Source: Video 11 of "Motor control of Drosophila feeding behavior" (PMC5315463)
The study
The authors map the muscles and motoneurons of the adult Drosophila proboscis (the feeding organ). They then switch small groups of neurons on or off with genetic tools and film what the proboscis does.

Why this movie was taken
It belongs to the activation tests of one driver line, GMR81B12-Gal4, picked up in a behavioural screen. The fly is GMR81B12 > TrpA1: the targeted neurons carry TrpA1, a heat-activated cation channel, so warming should activate them. 22°C is the control temperature and 29°C the activation temperature. Mounted adult fly, side view of the head and front of the body, in ordinary colour video; there is no fluorescent reporter, and the orange-red of the eye is not a marker. Single panel, shown as consecutive sequences at 22°C, 29°C and 22°C again; the temperature is printed at lower right. The caption mentions no sucrose stimulus. Recordings in this study were made at 25 or 50 frames/s; the playback speed, elapsed time and scale are not given for this movie.

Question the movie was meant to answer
Does the posture of the proboscis or any of its parts differ between 22°C and 29°C, and if so, is the difference still there after the return to 22°C?

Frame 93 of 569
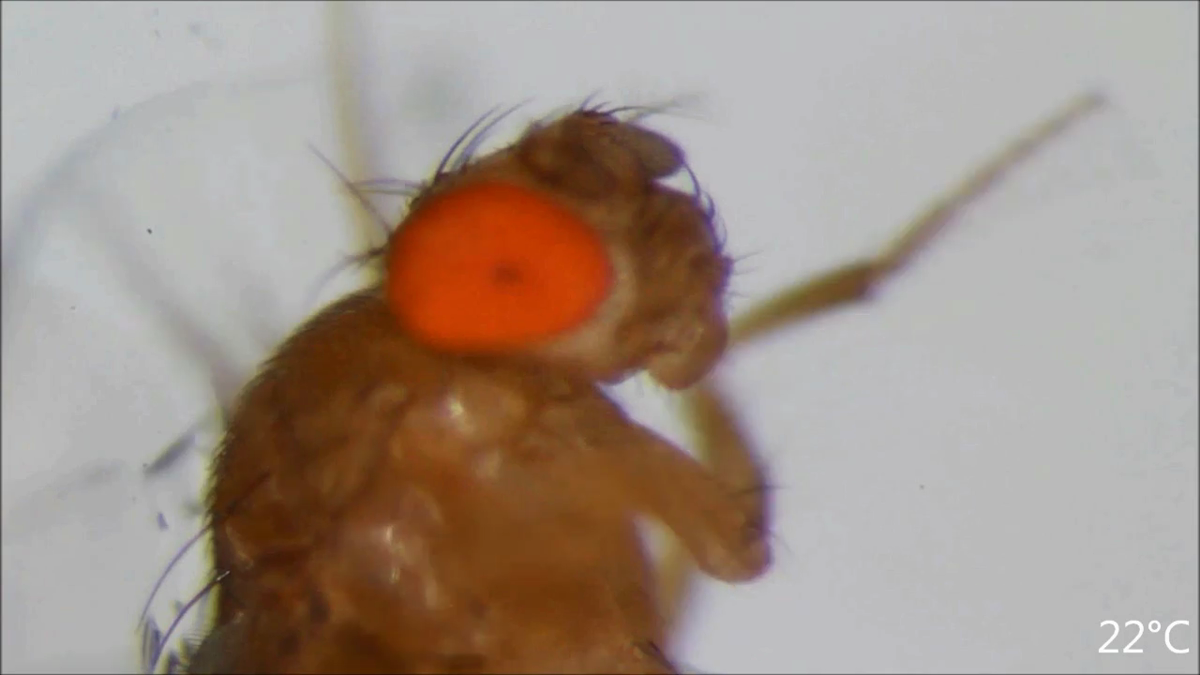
The proboscis of this fly is at rest, folded against the underside of the head, as expected while its TrpA1 channels should be largely closed at 22°C. Only a short, blunt lobe protrudes at the lower front of the head, probably the labellum with part of the folded mouthparts, and no extended shaft reaches beyond it. The jointed limb reaching forward beside it is a foreleg, with coxa, femur, tibia and slender tarsus in series; the blurred limbs behind the head are probably other legs.

The organ has three serial segments: the rostrum, hinged to the head; the haustellum, folded back against it; and the labellum, the paired tasting pads at the tip. From other work, motoneurons in the subesophageal zone of the brain each drive particular muscles. When sugar is tasted, the rostrum swings out, the haustellum unfolds, and the labellum extends and spreads; other muscles then fold the organ away.

Warming to 29°C should open TrpA1 and depolarise the GMR81B12 neurons without any need for taste input. Tissue clearing later found this line in motoneuron 6, which extends the labellum, in motoneuron 10, and variably in motoneuron 1, a retractor (PMC7316511). A limited labellar movement is therefore more likely than the whole extension program. One frame cannot show whether the posture is steady, but it provides the baseline.

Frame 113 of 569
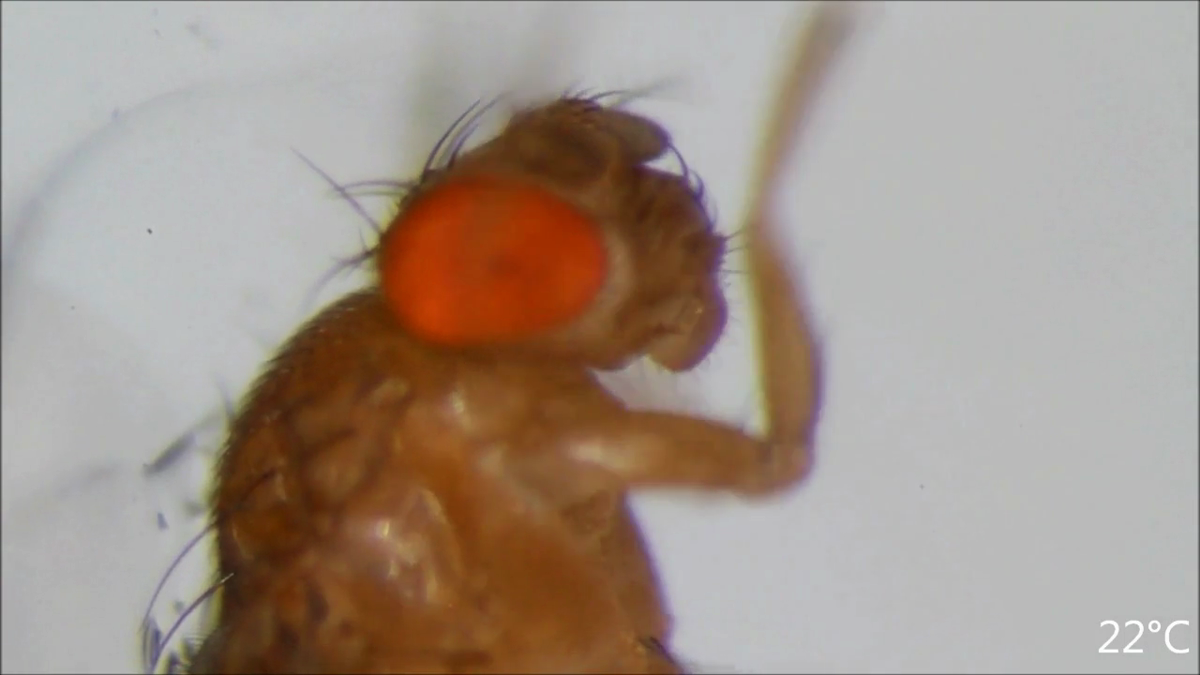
The fly is awake and its leg motor system is active, yet its proboscis stays folded, so the 22°C baseline is a retracted organ in a behaving animal. One foreleg swings at its base and repeatedly opens and closes between coxa and femur: the femur rises in front of the face, reaches forward, then folds back. The knee works partly on its own, so the tibia points up, forward or sharply down. Another leg briefly sweeps across the thorax, and at the end a blurred limb crosses the eye. Throughout, the labellar lobe keeps nearly the same shape and position against the head, with no rostrum swing or haustellum unfolding.

This could be struggling or searching by a mounted fly whose feet have no ground to grip, or the start of head grooming; a single eye crossing does not decide. Leg motoneurons lie in the ventral nerve cord, whereas those of the proboscis lie in the subesophageal zone, so leg drive need not recruit the feeding muscles. Elastic joints and some retractor tone may keep the organ folded. Leg movement alone at 29°C would therefore not be evidence of TrpA1 activation.

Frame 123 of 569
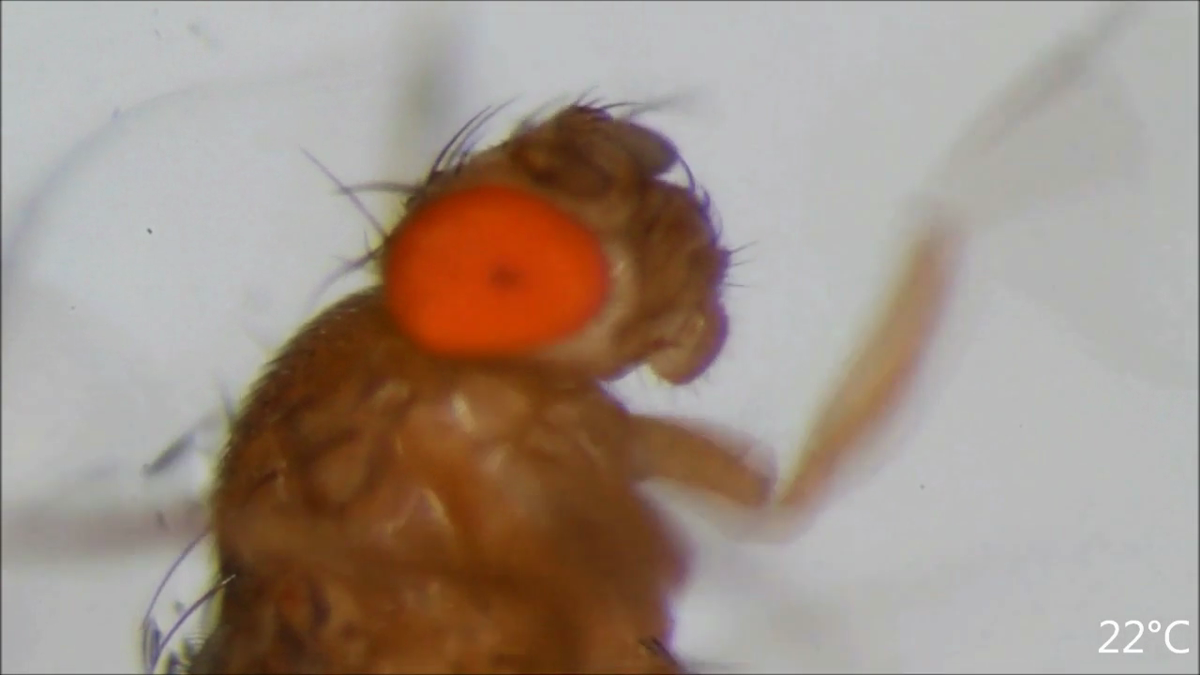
The fly keeps driving its legs rhythmically while the proboscis stays parked, which strengthens the 22°C baseline. One foreleg opens between coxa and femur until the femur points away from the face, folds back until it overlaps the edge of the labellum, holds briefly, then opens again. Another leg swings across the thorax meanwhile, and a blurred limb shades the eye each time the femur opens. Alternation like this probably comes from antagonistic trochanter muscles taking turns, paced by ventral nerve cord circuits and joint-position feedback.

The overlap is informative: if the femur actually touches the labellum, which this side view cannot establish, the contact evokes no visible extension. By the end the labellum sits slightly lower, but the eye and antennae move down with it, so the whole head has shifted, probably at the neck or from leg effort. At 29°C, proboscis movement must therefore be judged relative to the head.

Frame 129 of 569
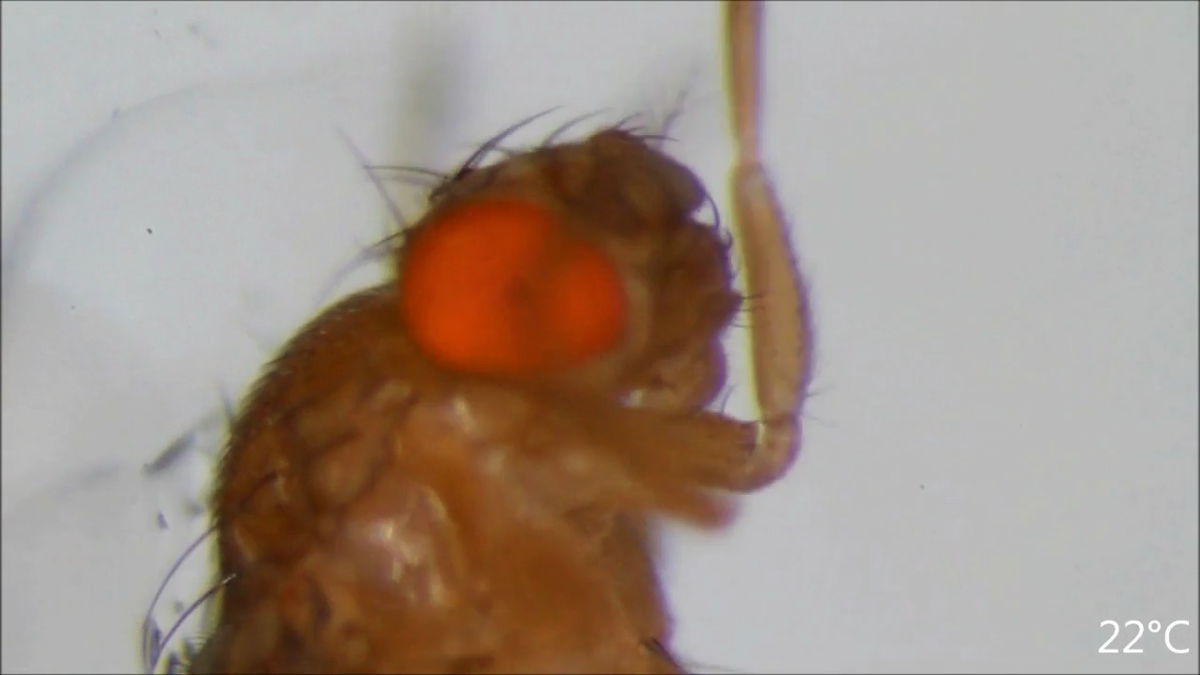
The fly raises its foreleg from the base and draws it in against the head, while the proboscis stays folded. The femur, which had reached forward, first swings back toward the face; then the coxa lifts to lie just under the labellum, with the femur upright along the front of the head and the tibia above it. Coxal muscles are therefore probably joining the trochanter flexors, a wider recruitment than the single-joint alternation seen before. A blurred limb also crosses the eye at both ends of this movement. Repeated crossing suits head grooming better than one reach would, but contact with the eye cannot be established and struggling remains possible.

The head tips forward and down as the leg rises, carrying eye, antennae and labellum together. Neck muscles could do this, or the leg could be pushing on the head. The labellum sits close to the coxa and is partly hidden by it, yet neither rostrum swing nor haustellum unfolding appears.

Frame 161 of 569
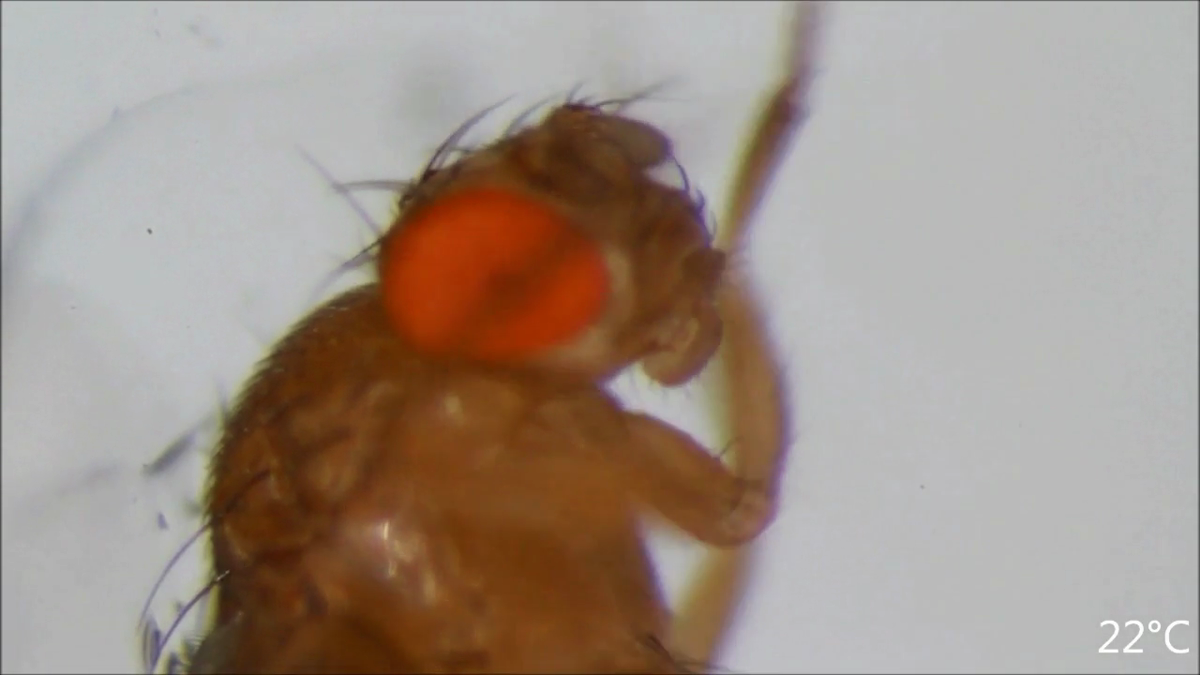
The fly lets the leg-to-face pose go and returns to cycling its foreleg, again without moving its proboscis. The tibia lowers away from the face, the coxa drops, and the femur opens until it points far forward; the leg then folds until the femur again stands near the mouthparts. The leg tip is smeared at mid-swing, so it moves fast, and other legs also sweep through, indicating broad leg motor activity. A limb shades or crosses the eye several times as the foreleg comes back, so grooming-like head sweeps remain as plausible as struggling.

The head stays nearly still through most of the cycle, then tips up and back at the end, with the femur close to the lower face. This could be neck muscle action, perhaps an avoidance movement, or a push from the leg. The tilt exposes more space beneath the labellum, which could be mistaken for the start of extension, but the lobe turns with the face and eye. No rostrum swing or haustellum unfolding is visible, so the 22°C baseline remains a folded proboscis.

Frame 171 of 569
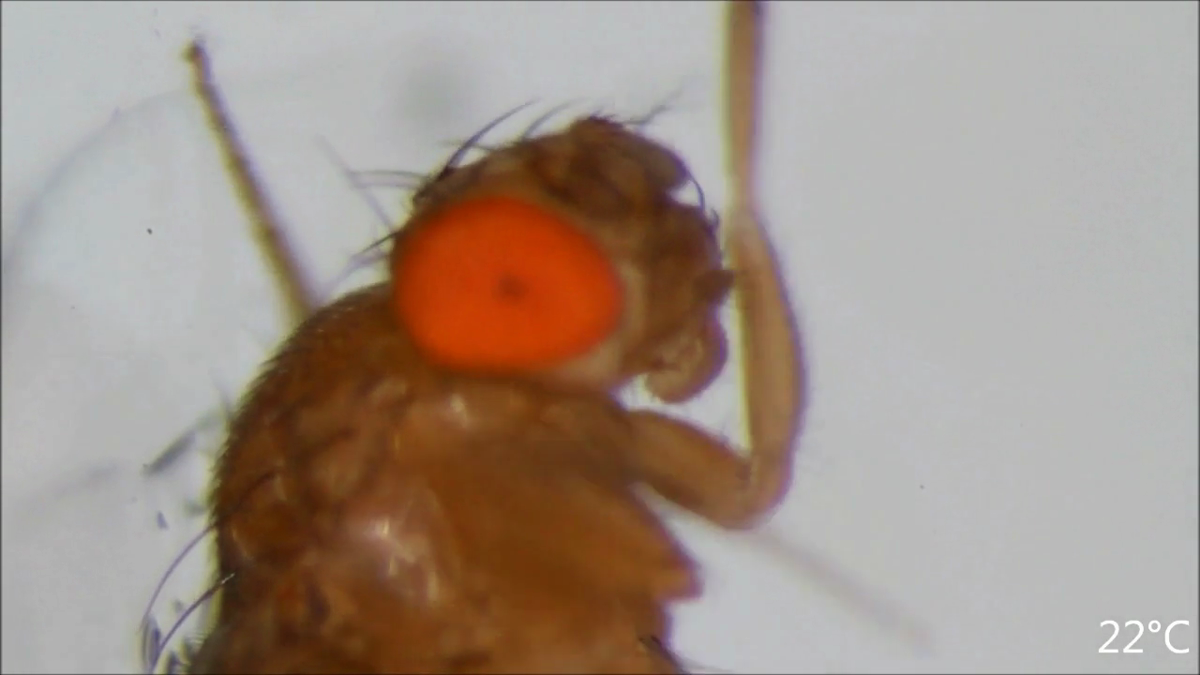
The fly pulls its foreleg tightly against the face and then releases it, again without recruiting the proboscis. The femur first closes in until the labellum overlaps its end and the tibia angles out from beside the lower face; the femur then swings forward, leaving a clear gap in front of the mouthparts. Trochanter flexors probably give way to extensors here, with the leg base also shifting. A second leg, perhaps a midleg, comes to stand above the thorax and stays there, so one leg holds while another moves. The limb crossing the eye at the start withdraws and does not return in this stretch, so grooming is not settled either way.

As the femur leaves, a small dark knob above the labellum shows clearly, probably a maxillary palp. Palps are carried by the rostrum, so its nearly constant position relative to the eye is extra evidence that the rostrum has not swung. The head dips slightly, taking palp and labellum with it. At 22°C, even close leg approach leaves the proboscis folded.

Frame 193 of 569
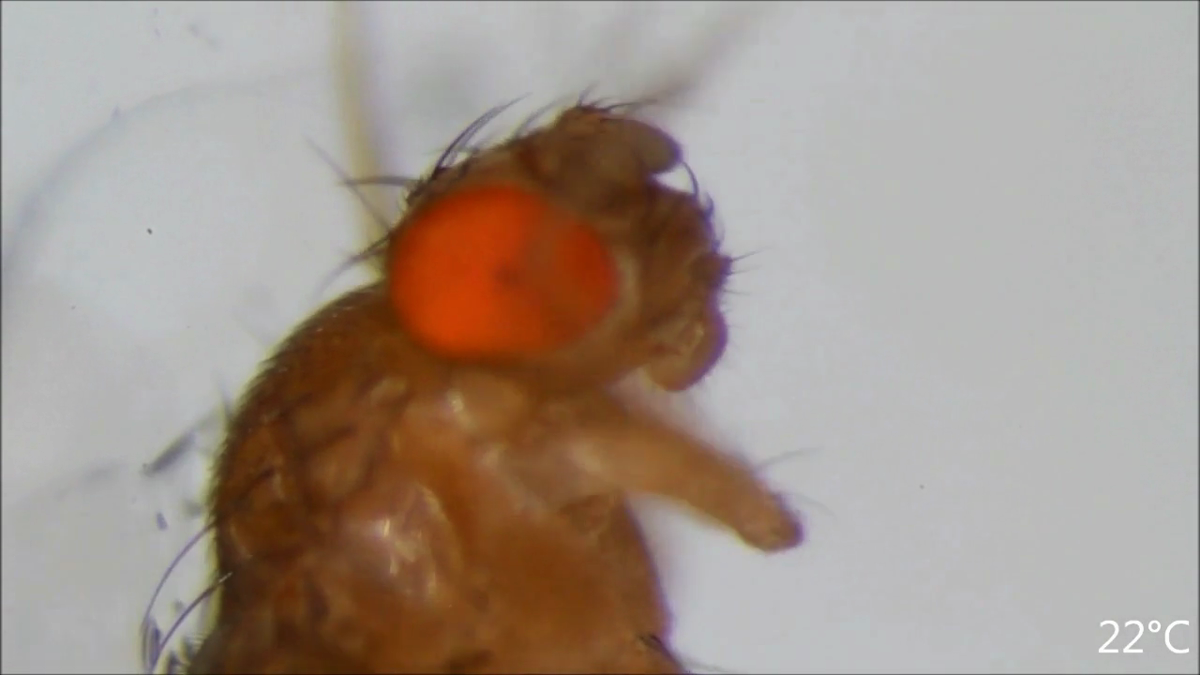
The fly now moves both forelegs close to its head, yet the proboscis still stays folded. The upright femur first leaves the front of the face and folds tightly under the labellum, so that the tibia projects from behind the face beside the palp. A femur then stands up in front again as a blurred leg crosses the eye, and by the end one coxa points forward with its femur hidden. Two coxal tips show together, so earlier notes may have credited one foreleg with movements shared by two.

The darker band on the eye is probably this out-of-focus leg, not a pigment change. It passes over the eye about three times here, which suits repeated eye sweeps; in grooming flies the forelegs sweep the head together, about 5–7 times per second (PMC8694699). Contact is not visible, so struggling cannot be excluded. The palp and labellum keep their positions relative to the eye, even as the head lifts slightly, so the rostrum has not swung out at 22°C.

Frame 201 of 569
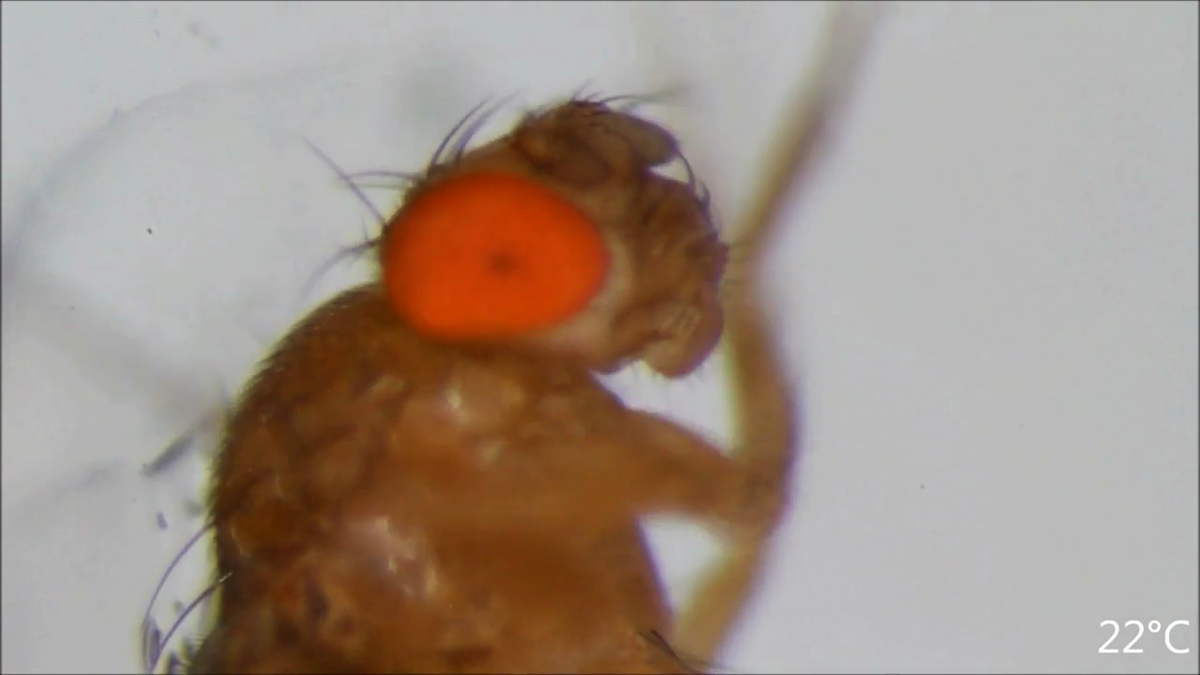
The fly keeps both forelegs working near its head, and its proboscis again stays folded. The leg crossing the eye slides down toward the cheek, passes over the rear of the eye once more, and leaves; the eye then becomes uniform, confirming that the dark band was an overlying limb. In front of the face, a femur appears with its tibia reaching outward; a coxa briefly lifts under the labellum and drops, and the femur returns upright, with the tibia now swung in close to the face.

A second segment runs down from near the same joint, so the two forelegs probably overlap there, and which femur belongs to which coxa is uncertain. Extensor and flexor drive probably alternates within each leg, but this short stretch cannot show whether the two sides are coordinated. A second pass over the eye strengthens the grooming-like reading, though contact remains unproven.

The labellum briefly looks shortened only because the coxa covers its lower edge. Once uncovered, it has the same folded form and relation to the eye, so the 22°C baseline holds.

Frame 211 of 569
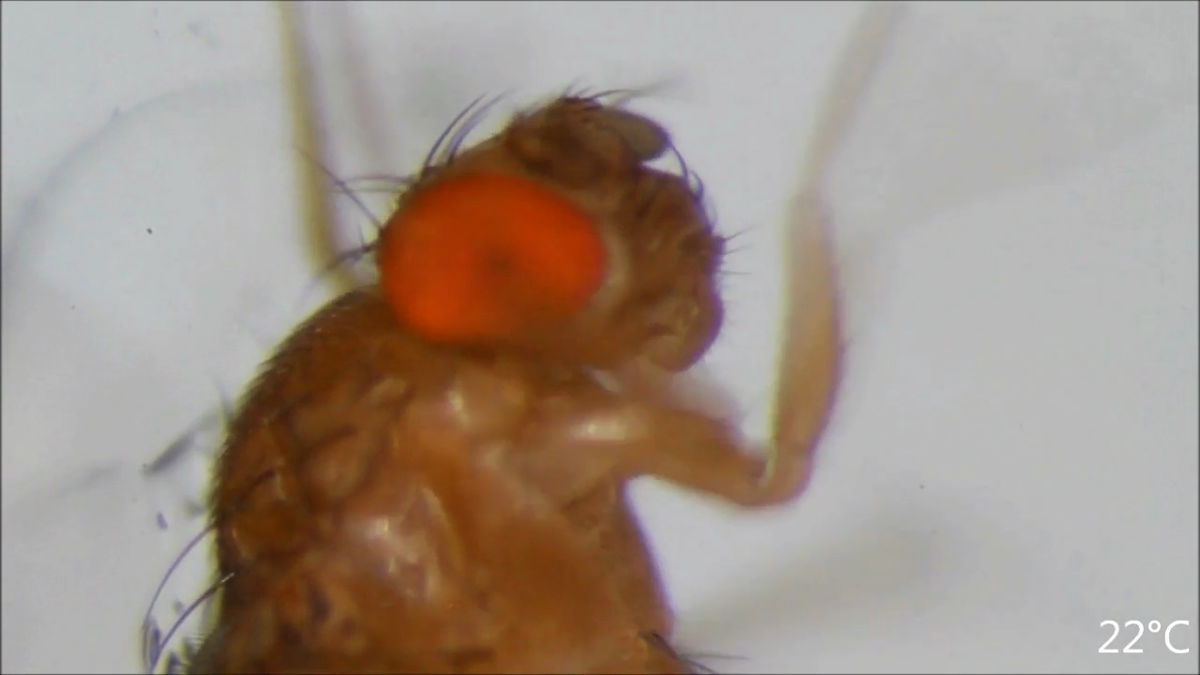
The fly folds a foreleg tightly beneath its head and then flings it open, while the proboscis stays retracted. The femur first closes in and passes behind the labellum, so that the tibia and slender tarsus stick out in front of the mouthparts. This could be mistaken for an extending proboscis, but the limb bends at its tibia-tarsus joint and disappears from there as the leg opens, leaving the labellum's shape and its relation to palp and eye unchanged.

The joint between coxa and femur then opens until the whole distal leg reaches well away from the face, and the femur swings upright again. Trochanter flexors probably hand over to extensors and back, with the leg base shifting too. Another leg, perhaps a midleg, stands behind the head.

As the foreleg opens, a blurred limb again darkens the eye. These crossings keep recurring with the foreleg cycle, so head sweeps are a reasonable reading, although struggling would also bring legs past the eye. Either way, leg activity at 22°C still leaves the feeding muscles visibly unrecruited.

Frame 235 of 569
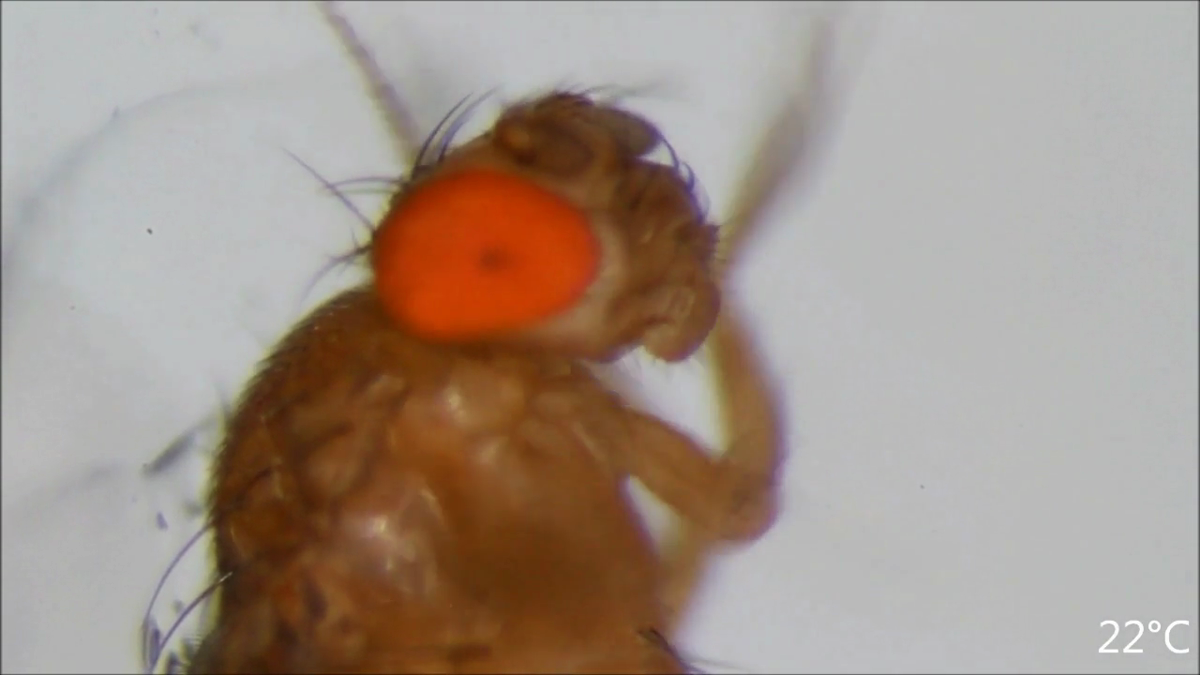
The fly keeps its proboscis folded at 22°C while its two forelegs take visibly different poses. One femur first closes toward the face, then opens until it reaches far forward, and rises again with the tibia first bent sharply forward, then held up. By the end, one femur stands beside the labellum while another segment, probably the opposite femur, points down from near the same joint. Each foreleg's circuit in the ventral nerve cord can therefore probably set its own joint angle at a given moment, though this does not establish regular left-right alternation.

The eye is shaded twice and clears each time as the legs shift, supporting the view that its shading is a blurred limb. Crossings have now recurred throughout this 22°C sequence, so grooming-like head sweeps are at least as likely as struggling. The head tips up slightly, and with the coxa lower the underside of the labellum is better exposed. The lobe and palp nevertheless keep their relation to the eye, so rostrum swing is not evident.

